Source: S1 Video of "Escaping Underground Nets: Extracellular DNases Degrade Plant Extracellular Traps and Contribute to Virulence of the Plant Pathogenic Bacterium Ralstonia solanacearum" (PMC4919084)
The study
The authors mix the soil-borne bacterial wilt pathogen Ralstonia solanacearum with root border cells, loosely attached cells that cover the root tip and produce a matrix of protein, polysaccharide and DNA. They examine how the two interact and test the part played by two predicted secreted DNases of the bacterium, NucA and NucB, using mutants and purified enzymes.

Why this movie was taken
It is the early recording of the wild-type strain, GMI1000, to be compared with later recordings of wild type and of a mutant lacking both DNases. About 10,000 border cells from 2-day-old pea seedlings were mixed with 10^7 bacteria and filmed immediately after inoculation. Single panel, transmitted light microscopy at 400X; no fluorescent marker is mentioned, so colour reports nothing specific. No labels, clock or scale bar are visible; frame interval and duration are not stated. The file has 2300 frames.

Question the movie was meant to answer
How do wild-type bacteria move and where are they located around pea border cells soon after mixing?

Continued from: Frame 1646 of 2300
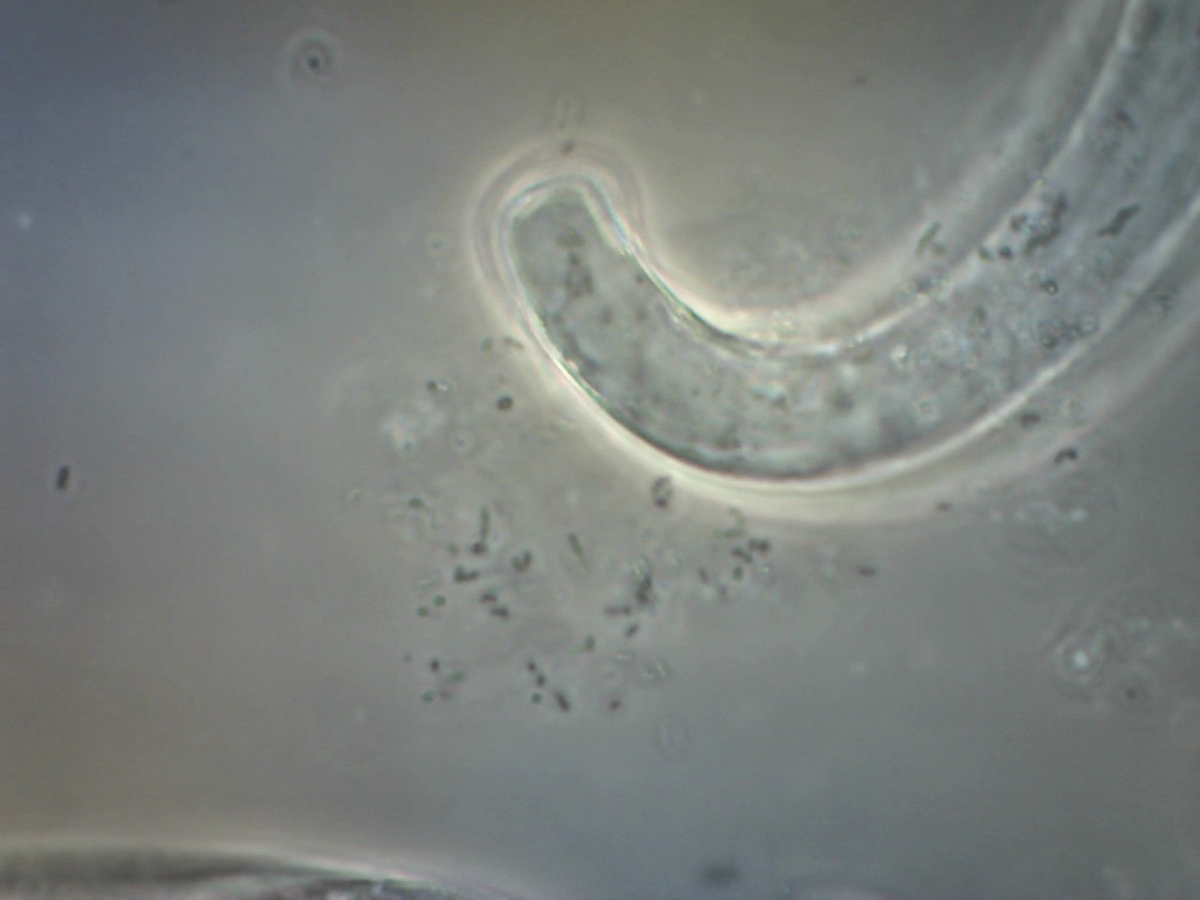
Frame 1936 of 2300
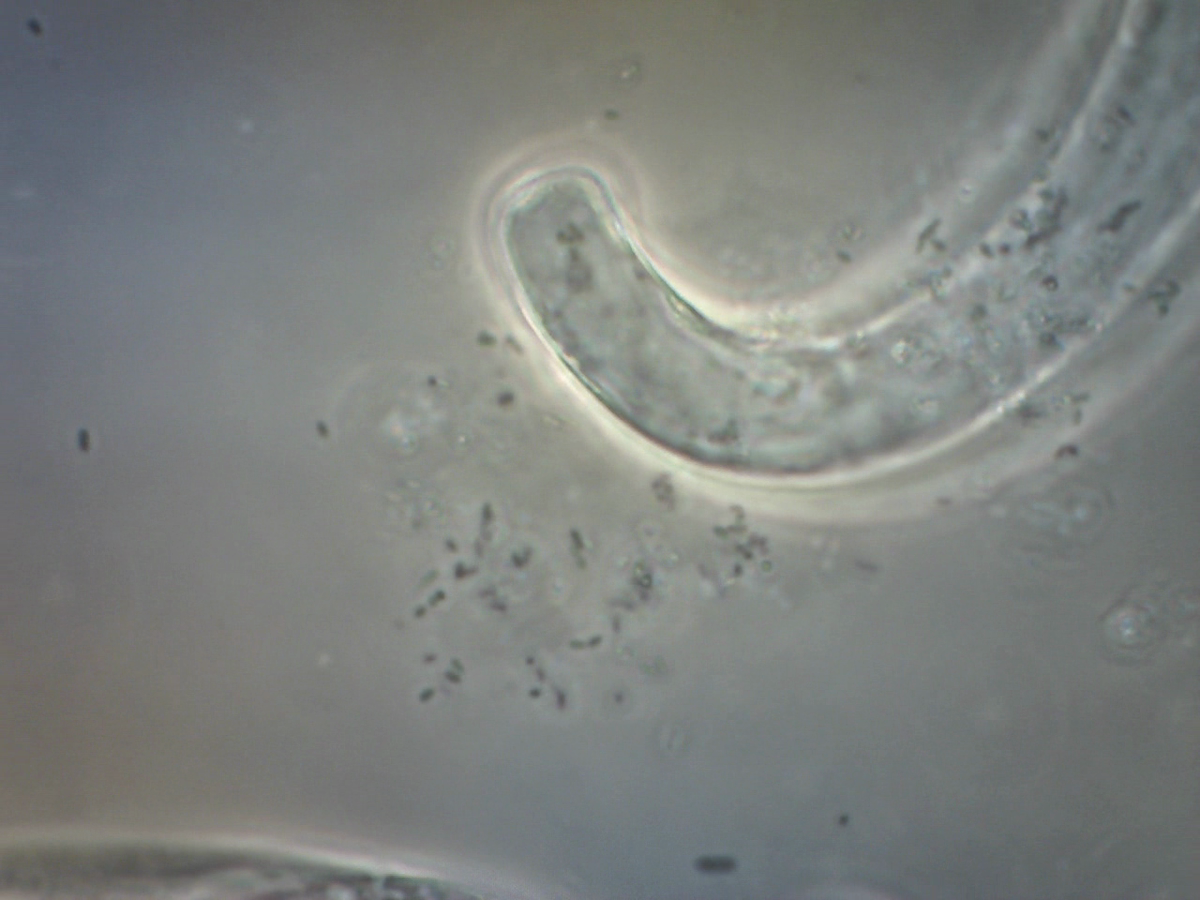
The patch still holds its bacteria while loose cells around it keep drifting past the border cell. The bacterium at the apex leaves without lasting attachment: it wavers, moves outward from the wall, then passes beyond the tip, about three body lengths in all. A rod between the patch and the open medium advances steadily a similar distance in the same general direction, as does the refractile clump. Such shared, slow movement fits flow better than flagellar runs. A few faster cells cross as well, including one that darts past the apex in a couple of frames, so swimming and drift go on side by side.

Patch rods tilt and sharpen with another focus shift, but their main layout survives, so I see no release or clear recruitment. One caution modifies my claim that anchoring is confined to the patch: a dark, elongated body, larger than a typical rod, stays fixed in the open medium beyond it. If bacterial, it probably sticks to glass, so adhesion could help fix the patch too. Matrix holding remains likely but unproven.

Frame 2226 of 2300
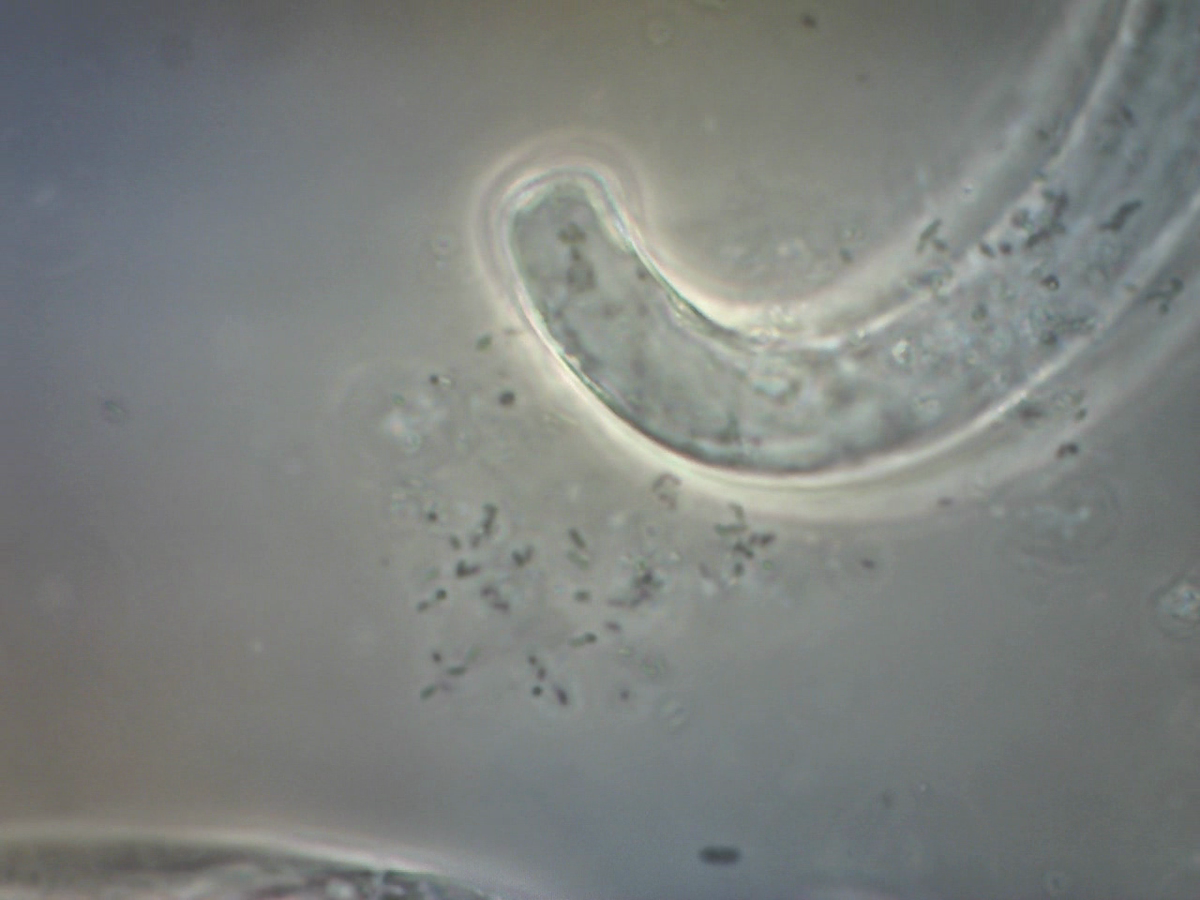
Both drift and swimming bring bacteria to the patch, but they end differently. The rod approaching from the open medium creeps inward about three and a half body lengths to the pale material at the patch's outer side and then stops advancing there. That could be early capture, although its halt is still short and it fades in and out of focus.

A swimmer does not stay. It comes into focus just outside the patch, touches the outermost rods, backs off, returns, then runs along the outer edge and away. It could have begun as a loosely held member out of focus, but it is first seen outside, so a visiting cell is the simpler reading. Again, the patch edge does not catch every bacterium that meets it.

In the far medium another bacterium makes a run of about fifteen body lengths, ending beside a slow, solitary rod before it is lost. Its speed, tens of times that of the drifting rod, marks it as a swimmer. The refractile clump meanwhile reaches the field edge, carried by flow.

Patch rods still tilt without leaving, and one near the convex flank turns nearly end-on in place. Confinement persists, with no general release; its binding material remains unidentified.

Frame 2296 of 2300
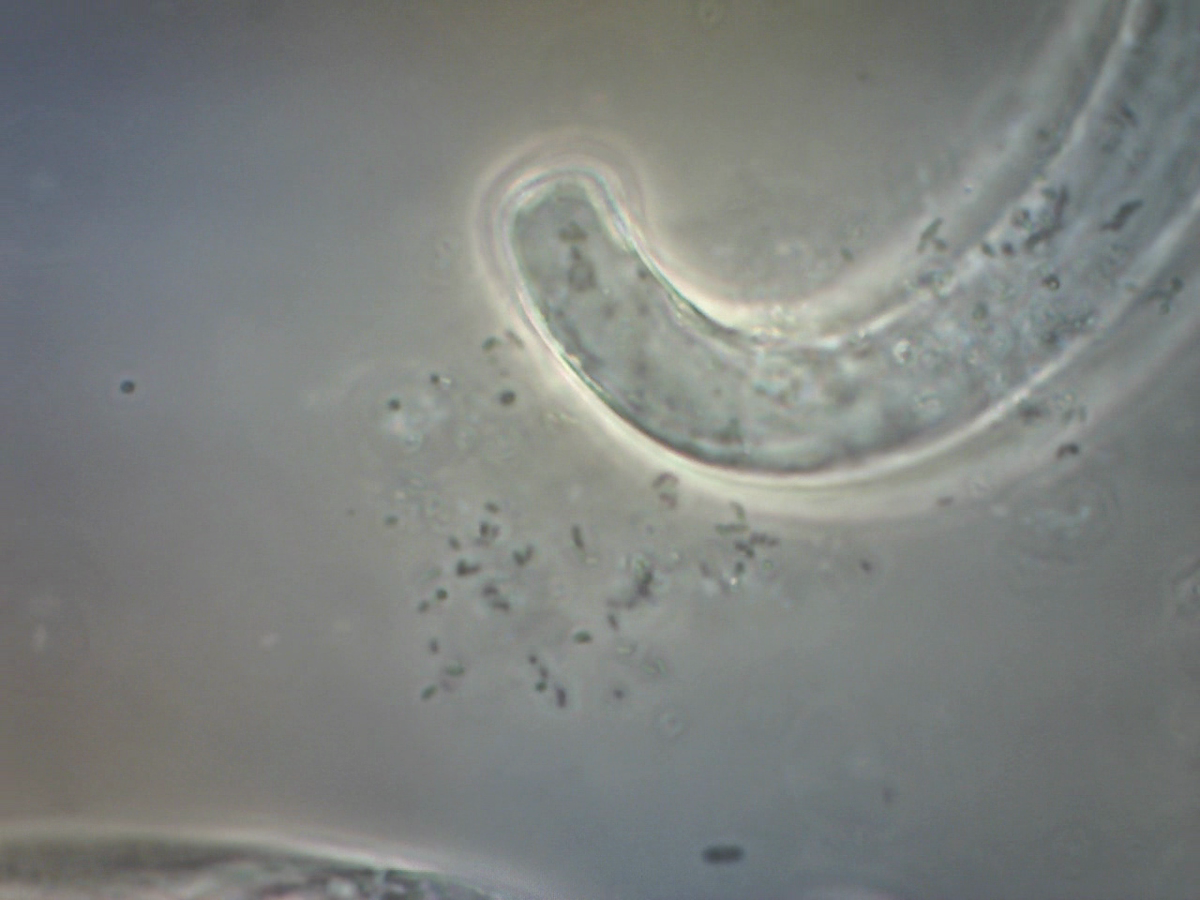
Most patch bacteria remain held at the last view, but the hold at the outer boundary is uneven. A small dark bacterium on the outer side of the patch jiggles back and forth and ends about one and a half body lengths farther from the border cell, against the prevailing drift. It is probably weakly held, squirming through soft matrix or swimming feebly. This qualifies my reading that patch members turn but do not travel.

The rod that drifted in sits over the pale material and no longer advances, jiggling by less than half a body length. Since flow still carries the refractile clump out of the field, and a lone rod far out turns end-on and creeps toward the border cell, something local probably keeps this rod there. It is the best candidate for capture in the recording, but the halt is too brief to be sure.

The main layout persists without wholesale release. Soon after mixing, then, many wild-type bacteria are already confined near the plant cell, probably by its matrix, while others swim freely around them. Whether DNA holds the confined cells, or NucA and NucB later free them, requires the mutant and enzyme comparisons.

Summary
Border cells shed from the pea root cap secrete a matrix that, in other work, holds microbes away from the growing tip [PMC6476171]. This movie shows bacteria in three states around one long border cell: held, drifting and swimming. Times are frame numbers, because no interval is given.

From frame 1, many *Ralstonia* rods lie in a loose patch off the cell's convex flank, mostly clear of the wall, and others lie over or under its shaft. Through frame 2296 the patch keeps its main layout while its rods tilt or pivot, as cells held in a soft gel would.

Some unattached bacteria creep past with a refractile clump that leaves the field, so flow explains their movement. One rod reaches the apex (871), pauses (1161) and comes loose (1351). Others swim, tens of times faster and with free turns: near the tip (289 to 361 and 977 to 1013), past the patch (1413 to 1433) and far out (1945 to 1977). Two swimmers touch the patch edge and leave (1577 to 1605 and 2141 to 2205). A drifting rod stops over pale material beside the patch (from about 2197), a possible capture. I saw no general release. Matrix probably holds the patch, but clumping or adhesion to glass could contribute.

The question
The movie answers this fairly well for one field. Location: soon after mixing, many wild-type bacteria are already clustered near the border cell, and the open medium holds few (frames 1, 871, 1351, 1936, 2296). Movement: patch members mostly turn without travelling, while loose bacteria either drift slowly or swim. Because some of the population swims freely beside the patch, the stillness of the patch cells points to local restraint, although they could also be a less motile subset. The movie does not show how the patch formed, what binds it or whether DNA is involved.

The study's other recordings put this in context. In the 24-hour wild-type field, bacteria move throughout the medium and few stay put. In the 24-hour field of the mutant lacking both nucleases, a stationary cluster lies off a border cell's convex flank, much as here, while other rods drift past. That fits persistent holding without the nucleases, but these are single fields of different cells.

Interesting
The patch lies mainly off one flank, and few bacteria sit inside the concave bend. The border cell might deposit matrix unevenly, or flow might pile matrix and bacteria on one side. I am sure of the asymmetry here, but not of its cause. Staining matrix DNA and polysaccharide around many cells, with and without flow, would test this.

Swimmers meet the patch edge and escape, while a slow drifter stalls beside it. The matrix might hold slow or non-swimming cells more easily, or longer contact might be needed. With two escapes and one stall this is only a hint. Tracking many arrivals, including a strain without flagella, would show whether motility affects capture.

The border cell's larger inclusions near the tip stay in nearly the same places throughout, with no evident streaming. The cell could be quiescent, stressed or dead, which matters because in corn only living border cells trapped lead particles [PMC6476171]. My confidence is low, because focus hides fine motion. Vital dyes and imaging in the plant cell's focal plane would help.

Faint outlines surround the drifting refractile clump (871) and the pale material beside the patch. They could be matrix fragments, cell ghosts or optical fringes. I am unsure which. Membrane, wall and DNA stains, with a focal series, would separate these.

